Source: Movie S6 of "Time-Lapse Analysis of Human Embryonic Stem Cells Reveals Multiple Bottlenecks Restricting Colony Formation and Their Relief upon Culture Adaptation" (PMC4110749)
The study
The authors plate dissociated human embryonic stem cells, film them, and track single cells to compare survival, division and movement in karyotypically normal and culture-adapted (karyotypically abnormal) sublines.

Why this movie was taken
It gives example cells for the motility analysis, which covers the first 12 h after plating, before division. Cells are from H7 sublines (normal H7.s14, adapted H7.s6), plated at low density; which subline each panel shows is not stated. Images are greyscale, with no fluorescent marker mentioned. Three columns show three separate cells, labelled with the authors' motility classes: Super-diffusive, Brownian-like, Non-motile. Top: the cell, with a drawn outline and a dot marking its tracked position. Bottom: its track in µm from its starting point (axes -60 to 60, negative upward); track colour appears to run from light orange (early) to black (late). One frame every 10 min; printed clock 00:00 to 12:00 h.

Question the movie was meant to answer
How does each individual cell move over the first 12 h, and how do the tracks compare?

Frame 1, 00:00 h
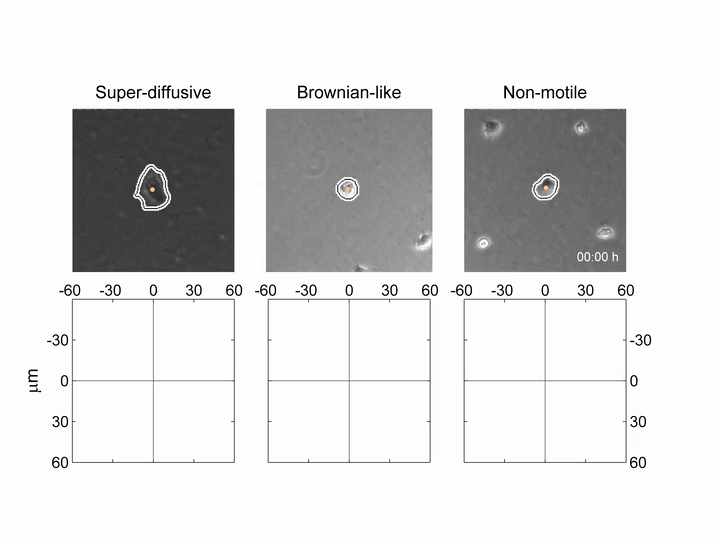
These are single human embryonic stem cells, dissociated and plated sparsely. Such cells normally live in tight epithelial colonies held together by E-cadherin, and in other work separating them releases Rho/ROCK-driven actomyosin contraction that causes blebbing and often death. To recover, a cell must bind matrix through integrins, spread, and form actin-rich protrusions. It can then crawl if it keeps one front dominant and its rear detaches, and crawling is one way an isolated cell could find neighbours and rebuild a colony. The experiment asks how far and how persistently each cell travels in the first 12 h, before division.

The three cells start in different states. The super-diffusive cell is already flattened and angular, with a thin margin around a darker, probably nuclear, centre and a small corner-like projection, so it has adhered and spread to roughly 30 µm if the images share the plot scale. The Brownian-like cell is still compact, round and bright-edged, as expected of a thick, barely spread cell. The non-motile cell is small and slightly oval, with little visible lamella, although several separate cells lie around it. No displacement exists yet, so the class names are the authors' later verdicts, and spreading alone does not show that a cell will migrate.

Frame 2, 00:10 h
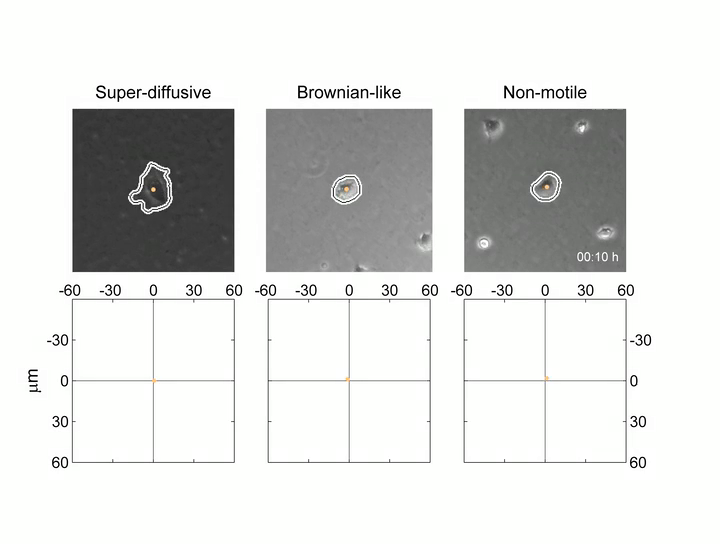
All three cells are reshaping their edges while their bodies stay within about 2 µm of the start, so protrusion and spreading are not yet producing travel.

The super-diffusive cell has pushed its corner projection out by roughly 4 µm into a blunt lobe, and a second corner has appeared on the opposite upper margin. Actin polymerisation is the likely driver, since a few µm in 10 min is well within its reach. With protrusions on different sides and the dark centre nearly in place, no single front dominates yet.

The Brownian-like cell is changing from round to spread: its outline widens from about 16 to 22 µm and its bright rim fades, as expected when a thick cell flattens. New integrin adhesions probably hold the advancing edge down, though one interval cannot exclude transient blebbing.

The non-motile cell becomes slightly broader and smoother, without a distinct protrusion. Its small shift matches the others', so the classes cannot yet be told apart by displacement.

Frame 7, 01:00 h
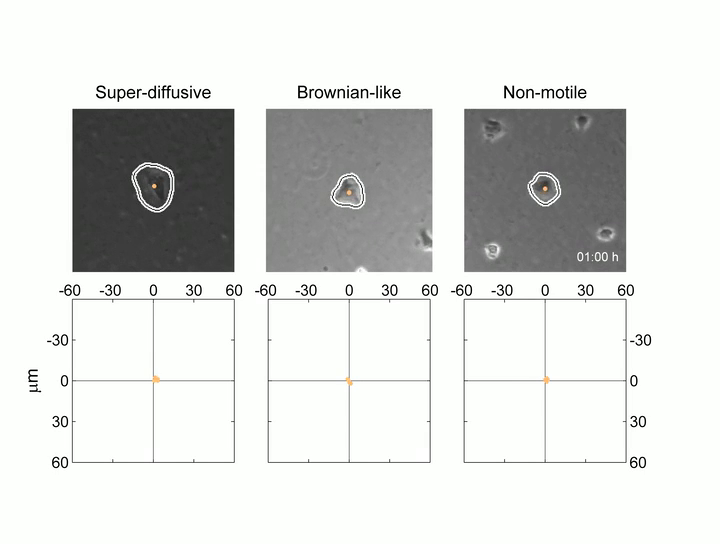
In the first hour the three cells keep testing their surroundings with protrusions but do not travel: every track stays within a few µm of its start. The super-diffusive cell has lost its side lobe, which was gone within 10 min, so that protrusion probably failed to form lasting adhesions. Its outline has varied between narrow and broad, with no stable front, although a drawn margin this faint may exaggerate the changes.

The Brownian-like cell has gone from round to a three-cornered shape about 25 µm across and held it for most of the interval. That favours adhesion-backed spreading over transient blebbing, and corners pulling in different directions would probably cancel out.

The non-motile cell extends and withdraws small corners around a fixed centre, so its edge is active. Nearby, one still-bright cell shifts by roughly 8 µm while others stay put, and another darkens as it flattens. That dish therefore permits both movement and spreading.

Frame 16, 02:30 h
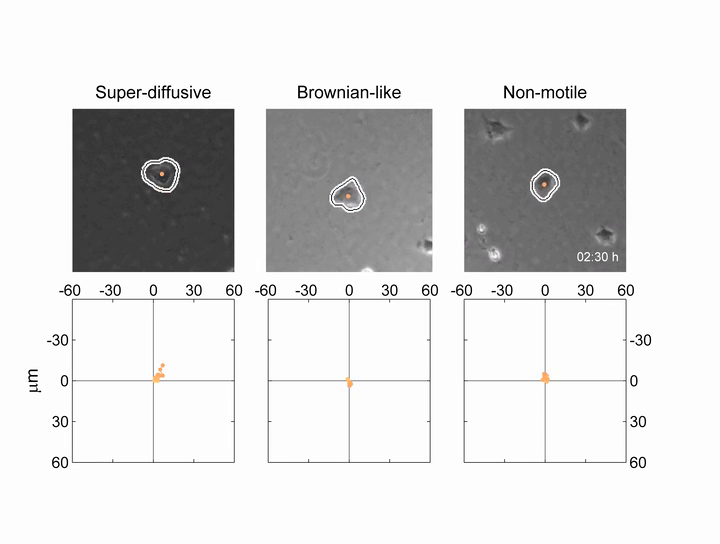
The super-diffusive cell has begun to crawl: it establishes a broad front on one side, then pulls in its rear. By 01:40 its upper margin widens between two corners while the opposite end tapers into a tail. The tail is gone by 02:20, and the tracked centre advances toward the broad side, ending about 13 µm from its start, with most of that gain after 02:00. Actin polymerisation probably built the front, with myosin contraction and release of rear adhesions freeing the tail. One such cycle does not yet show persistence.

The Brownian-like cell rearranges its corners, from triangular to squarer and back to three-cornered, but stays within about 4 µm. The non-motile cell also drifts only about 4 µm, so these two remain inseparable by displacement.

Near the non-motile cell, one neighbour flattens into an angular shape, while the bright one swells into a lumpy mass, then appears as two unequal bright bodies. Blebbing and fragmentation is my guess, but division is not excluded.

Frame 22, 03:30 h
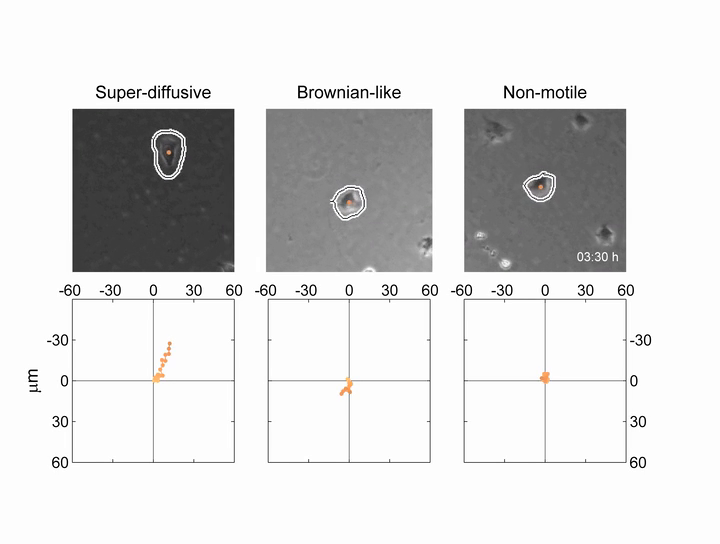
The super-diffusive cell now shows persistence: it repeats the crawling cycle in nearly the same direction, adding about 17 µm in this hour to end about 30 µm from its start. By 03:10 it has a broad front and a trailing corner, and by 03:30 it is elongated, wide ahead and tapered behind. Its front-rear polarity therefore outlasts single protrusions, probably through Rac-driven actin at the front and Rho-driven contraction at the rear.

The Brownian-like cell starts to move but reverses. It drifts away from its start, then its centre shifts about 5 µm toward a pointed corner by 03:00. By 03:30 that corner has pulled in, the cell is rounder, and its centre has moved back. Its protrusions can pull the body but do not stay dominant.

The non-motile cell still remakes its corners within about 5 µm of its start, so it lacks net travel rather than edge activity. Nearby, small pieces now lie between the two bright bodies, favouring fragmentation over division.

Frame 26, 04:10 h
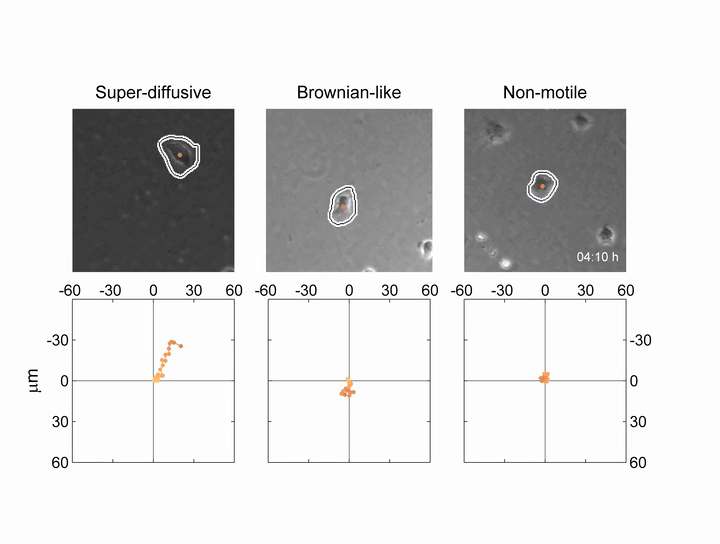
The super-diffusive cell pauses and then turns, so its polarity lasts for a while but can be reset. Its centre gains only a few µm by 04:00 as the tapered cell broadens into a triangle and then stretches along a diagonal. By 04:10 it has a broad margin with a new corner on one flank, and its centre jumps about 6 µm that way, roughly at right angles to its earlier path. Probably the old front lost its Rac-driven actin growth while a side protrusion won. The turn leaves it only about 33 µm from its start, and one step does not show that the new direction will hold.

The Brownian-like cell is reorienting faster: its long axis swings within single 10 min intervals, and its centre shifts back and forth over ground already visited, about 10 µm from its start. Here protrusion and contraction move the body, but the direction is soon lost.

The non-motile cell re-forms and withdraws a corner, then rounds its outline, still within about 5 µm of its start.

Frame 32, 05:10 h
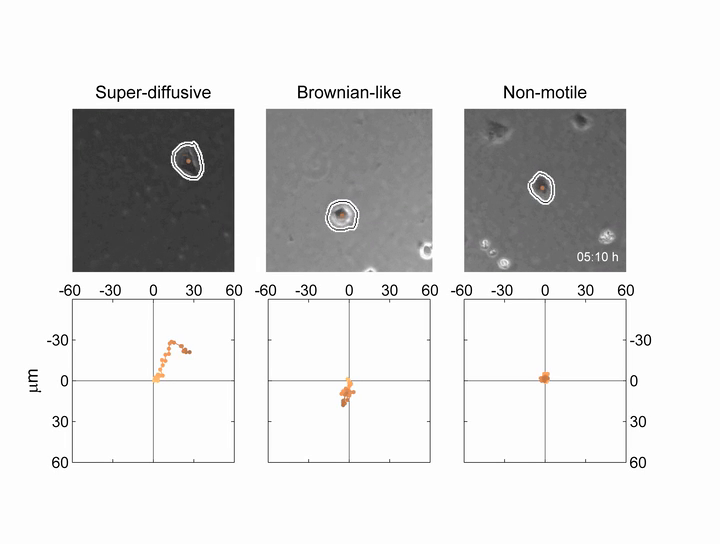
The super-diffusive cell keeps its new heading with one slow crawling step, gaining about 8 µm in the hour to end about 34 µm from its start. Its leading end extends by roughly 8 µm as the cell stretches along a diagonal by 04:30. The front then holds while the rear margin pulls in by roughly 10 µm, leaving a more compact cell by 05:10. Protrusion and rear contraction thus act in sequence, probably by actin growth and then by myosin contraction with release of rear adhesions.

The Brownian-like cell steps away from its start to about 17 µm by 04:20, slides all the way back to about 10 µm by 04:40, then moves out again to about 19 µm. Its pointed corners disappear, and from 04:50 it is rounder with a lighter, thicker-looking rim, probably because protrusion is no longer polarised.

The non-motile cell keeps remaking corners around its fixed centre. One dark, spread neighbour abruptly becomes bright and lumpy between 04:50 and 05:00, which suggests blebbing contraction and perhaps death. The non-motile cell remains attached, so its immobility does not look like dying.

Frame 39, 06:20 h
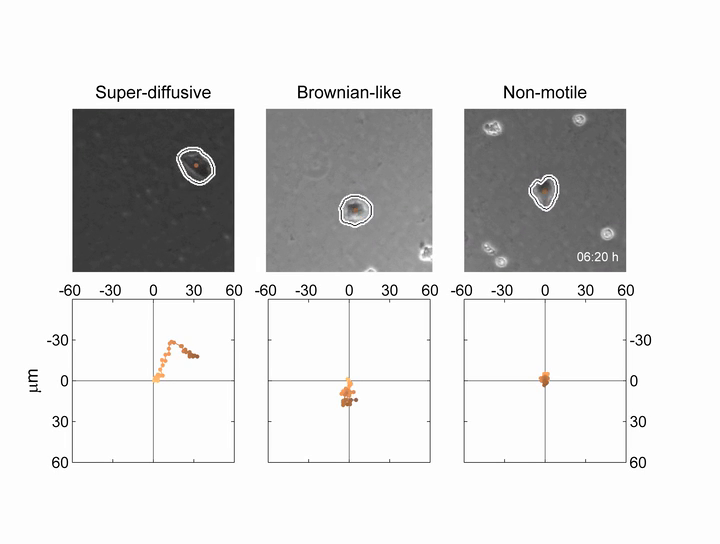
The super-diffusive cell still holds the heading it took after its turn but crawls slowly, gaining about 7 µm to end roughly 37 µm from its start. It narrows by 05:40, stretches along its path by 06:00 to 06:10, then broadens again. Its polarity axis therefore seems to survive even when advance is weak.

The Brownian-like cell shows that its rounding was reversible: by 05:20 it throws out a blunt lobe, which is gone by 05:30, then forms corners on other sides before rounding again at 06:20. Protrusions probably arise readily but no site stays dominant, so it doubles back, ending about 15 µm from its start, closer than before.

The non-motile cell keeps extending and withdrawing corners within about 5 µm. Two spread neighbours contract abruptly: one rounds into a smooth, bright body by 05:50, the other collapses into a bright, lumpy mass by 06:10. Blebbing and death are likely for the lumpy one; the smooth one could instead be detaching or rounding for mitosis. Attachment is evidently insecure in this dish, yet the non-motile cell stays spread.

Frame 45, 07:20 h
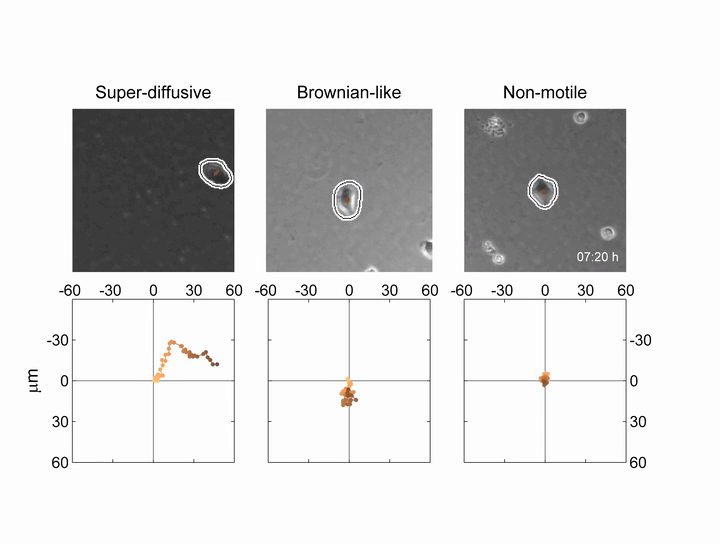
The super-diffusive cell speeds up again, gaining about 16 µm to end roughly 48 µm from its start. The run starts at its rear: by 06:40 the trailing margin has pulled in by about 8 µm while the front has barely moved, and the cell veers slightly and shortens along its path into a compact body. The front extends from 06:50, a lobe pushes out on the forward side at 07:00 and the body follows, leaving the cell stretched along its course by 07:20. Rear contraction and adhesion release probably began the run and a renewed front sustained it along the old heading, so small deviations are corrected rather than accumulating.

The Brownian-like cell is just as active but undoes its own progress. Corners appear on one side and then the other, and at 07:00 it is pulled wide with inward-curving edges between its corners, as expected of a contractile cell held at several adhesions. By 07:10 these have retracted, and it ends only about 7 µm from its start.

The non-motile cell stretches into a spindle by 07:00, then shortens, its centre nearly fixed. Opposed ends probably balance each other's pull. One contracted neighbour disperses into granular fragments, strengthening the case for death.

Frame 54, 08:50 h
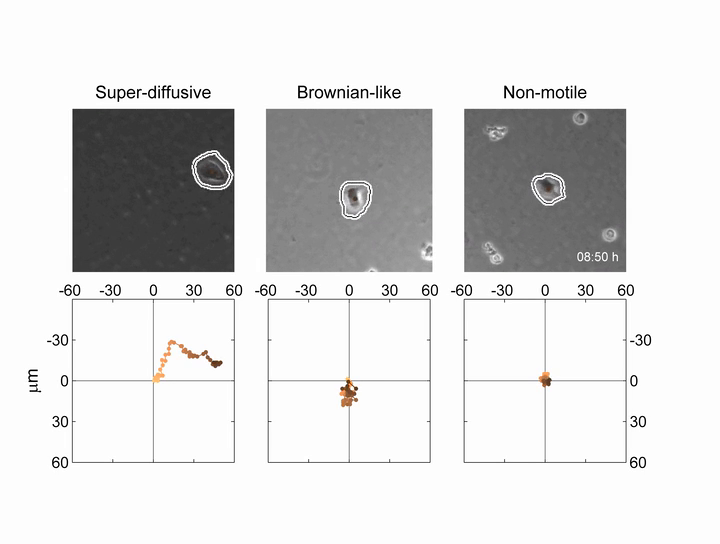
The super-diffusive cell stalls and starts to lose ground: its front-rear polarity has probably weakened, though protrusion continues. It broadens with several corners by 07:40, rounds, then extends an arm on its trailing side at 08:00, leaving an inward-curved margin that is gone by 08:10, when a point appears on one flank. Its centre creeps to its farthest, about 52 µm from the start at 08:30, then slips back about 6 µm by 08:50. Competing protrusions probably cancel out, as in its first hour. The cell touches the field edge, so its outline is clipped and the farthest point may be underestimated.

The Brownian-like cell polarises in shape without crawling persistently. It grows a point by 07:50, stretches into a spindle that swings round by 08:20, shortens and passes almost over its starting point at 08:40, then shifts off again by about 7 µm by 08:50. Considerable movement has thus yielded almost no net displacement.

The non-motile cell still remakes its corners around a fixed centre. Its contracted neighbours have not re-spread, and the granular one shrinks to a smaller clump, favouring death over reversible detachment. The smooth one has stayed round for 3 h without dividing, too long for ordinary mitotic rounding.

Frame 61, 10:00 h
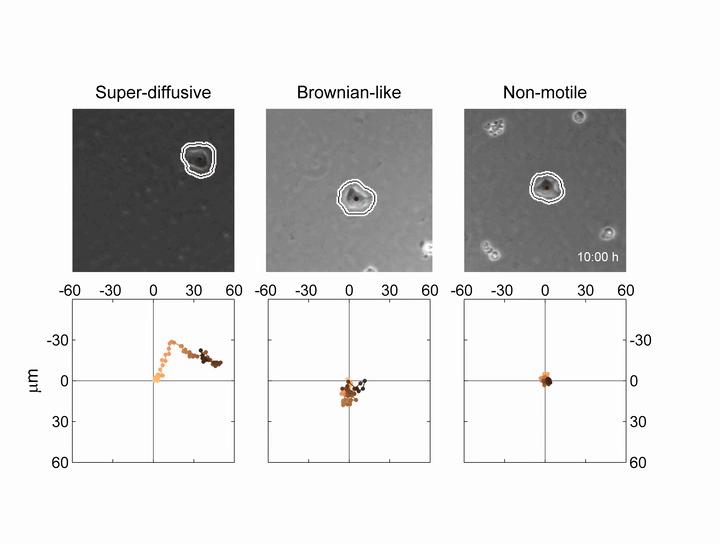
The super-diffusive cell reverses, so the stall has become a loss of its old polarity. By 09:20 its centre has slipped back over ground already crossed, to about 39 µm from the start, then hovers. By 09:40 the cell is stretched between corners, one drawn into a thin point. The margin between that point and the next corner then moves out level with the point's tip, and the body follows by about 9 µm, leaving the point absorbed and the cell about 41 µm from the start by 10:00. The point probably marked one edge of a new, short-lived front, set at a steep angle to the old heading. Persistence comes in bouts, weakening my earlier suggestion that deviations are corrected.

The Brownian-like cell makes a brief directed run as a bright, thick oval, reaching about 11 µm from its start by 09:20. By 09:40 it has doubled back, a corner pointing toward the ground it left, then broadens and dims as it probably flattens, about 9 µm out.

The non-motile cell throws out a thin spike at 09:10, shortens it by 09:20 and loses it by 09:30, with almost no body movement; probably the spike gained too little adhesion or traction. Its contracted neighbours still have not re-spread.

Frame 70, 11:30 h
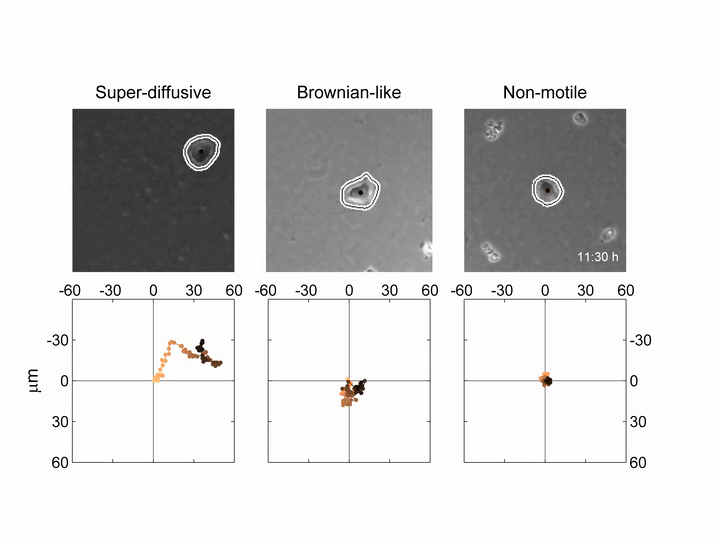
The super-diffusive cell is still protruding, first hovering and then making one short run across its second heading, roughly parallel to its first. A thin spike at 10:20 is gone by 10:30, and the centre slips back about 3 µm by 10:50. A point forms on the far margin by 11:00, and by 11:20 two corners flank a broad edge with the body moved about 8 µm toward it in 30 min, about 47 µm from the start. This looks like a new front, but by 11:30 both corners have retracted with no further gain, so its adhesions probably did not mature.

The Brownian-like cell keeps much the same long axis from 10:20 to 11:00, yet its centre shuffles back and forth, ending about 9 µm out. Elongation alone is therefore not front-rear polarity; both ends probably pull. Its axis then swings and a new corner appears.

The non-motile cell goes from triangular to oval to round around a fixed centre. It stays dark, arguing against detachment or mitotic rounding.

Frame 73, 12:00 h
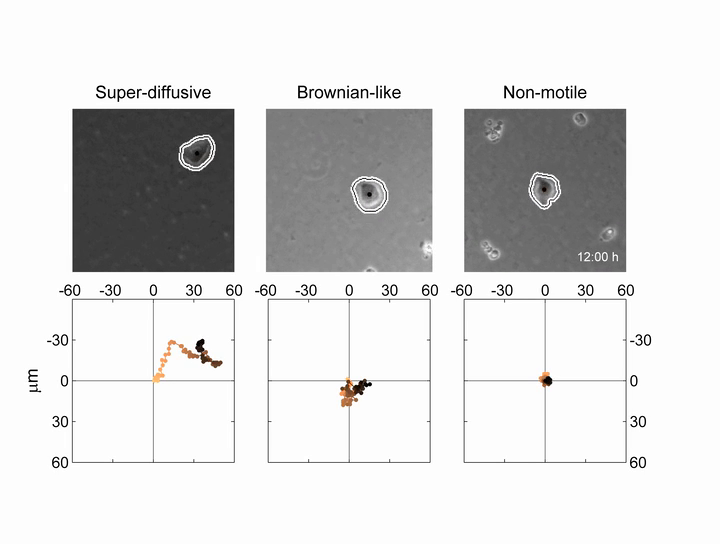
The cells finish 12 h undivided and all still remodelling their edges, so what separates them is whether protrusions become sustained travel. The super-diffusive cell stretches and throws out a hooked spike by 11:40, which shortens by 11:50 and is gone by 12:00 as the body slips back about 3 µm. Unlike the points at 09:40 and 11:00, which the body followed, this one probably lacked the adhesion to pull it forward. The cell ends about 42 µm from its start, mostly from its early bouts of persistent polarity.

The Brownian-like cell loses its corner by 11:40, shows an inward-curved trailing flank at 11:50, then rounds as its centre moves about 6 µm outward. Rear contraction probably helped, but earlier runs like this reversed; it ends about 15 µm out. Its 10 min steps nevertheless add up to about 200 µm, more than the super-diffusive cell's 160 µm, so it differs in holding a direction, not in moving less.

The non-motile cell makes new corners yet ends within about 2 µm of its start, probably lacking a dominant front or balanced by opposing adhesions. These single examples cannot link motility to either subline.

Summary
Single human embryonic stem cells, cut off from their colony, must attach, spread and polarise before they can crawl. In the first hour all three cells changed shape but barely moved. The super-diffusive cell then formed a broad front and withdrew its tail (01:40 to 02:30), and repeated this to reach about 30 µm by 03:30. It turned at 04:10, slowed, sped up to about 48 µm by 07:20, peaked near 52 µm at 08:30, then slipped back, made two short sideways runs and ended about 42 µm out. The Brownian-like cell flattened by 00:10, then formed corners, rounded and doubled back, reaching 19 µm at 05:10 but nearly recrossing its start at 08:40. The non-motile cell remade its edge for 12 h within about 5 µm. The Brownian-like cell took the longer steps, so the contrast with the super-diffusive cell is one of direction, not speed. Probably all three can drive actin protrusion, but only the first kept one front dominant long enough, with rear contraction and adhesion release, to travel far. Rac, Rho, myosin and integrin activity were not imaged. No tracked cell divided.

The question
The movie answers clearly how these three cells moved. The super-diffusive cell travelled in directed bouts, seen by comparing 02:30, 05:10 and 08:50, with a partial reversal by 12:00; its 10 min steps add up to about 160 µm and it ended about 42 µm from its start. The Brownian-like cell stepped farther in total, about 200 µm, but tended to reverse, so its track is a compact cloud at 08:50, ending about 15 µm out at 12:00. The non-motile cell's points overlap throughout, ending about 2 µm away; its small steps include jitter from the changing outline. The comparison of mechanisms is only partly answered, because adhesion and force are invisible. One cell per class, with sublines unstated, cannot show how common each behaviour is or link it to adaptation.

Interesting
1. Persistence came in bouts: directed runs were separated by stalls, a turn and a reversal. Super-diffusive motion may therefore be a temporary polarised state rather than a fixed cell type. Other work found single human embryonic stem cells diffusive on average, with direction remembered for roughly half an hour (PMC5428844). The bouts are clear, but in one cell. Test: longer tracks of many cells with a Rac or actin reporter, scored for switching.

2. The non-motile cell stayed spread while all four initial neighbours ended contracted or fragmented (compare 02:30 with 12:00). Survival may not require motility. Two neighbours stayed round for at least 6 h without dividing, which argues against mitotic rounding; death is likely but unproven. Test: a caspase or membrane-integrity dye during tracking, with and without ROCK inhibitor.

3. Thin points had different fates. Those at 09:10 (non-motile cell), 10:20 and 11:40 (super-diffusive cell) retracted without moving the body, whereas those at 09:40 and 11:00 were followed within 20 min by an advance of that margin and of the body, by about 8 to 9 µm. A point may help only when the neighbouring edge advances with it as a broad front, as at 01:40 to 03:30. Confidence is moderate to low, since outlines are drawn. Test: image paxillin and actin, with traction-force microscopy.

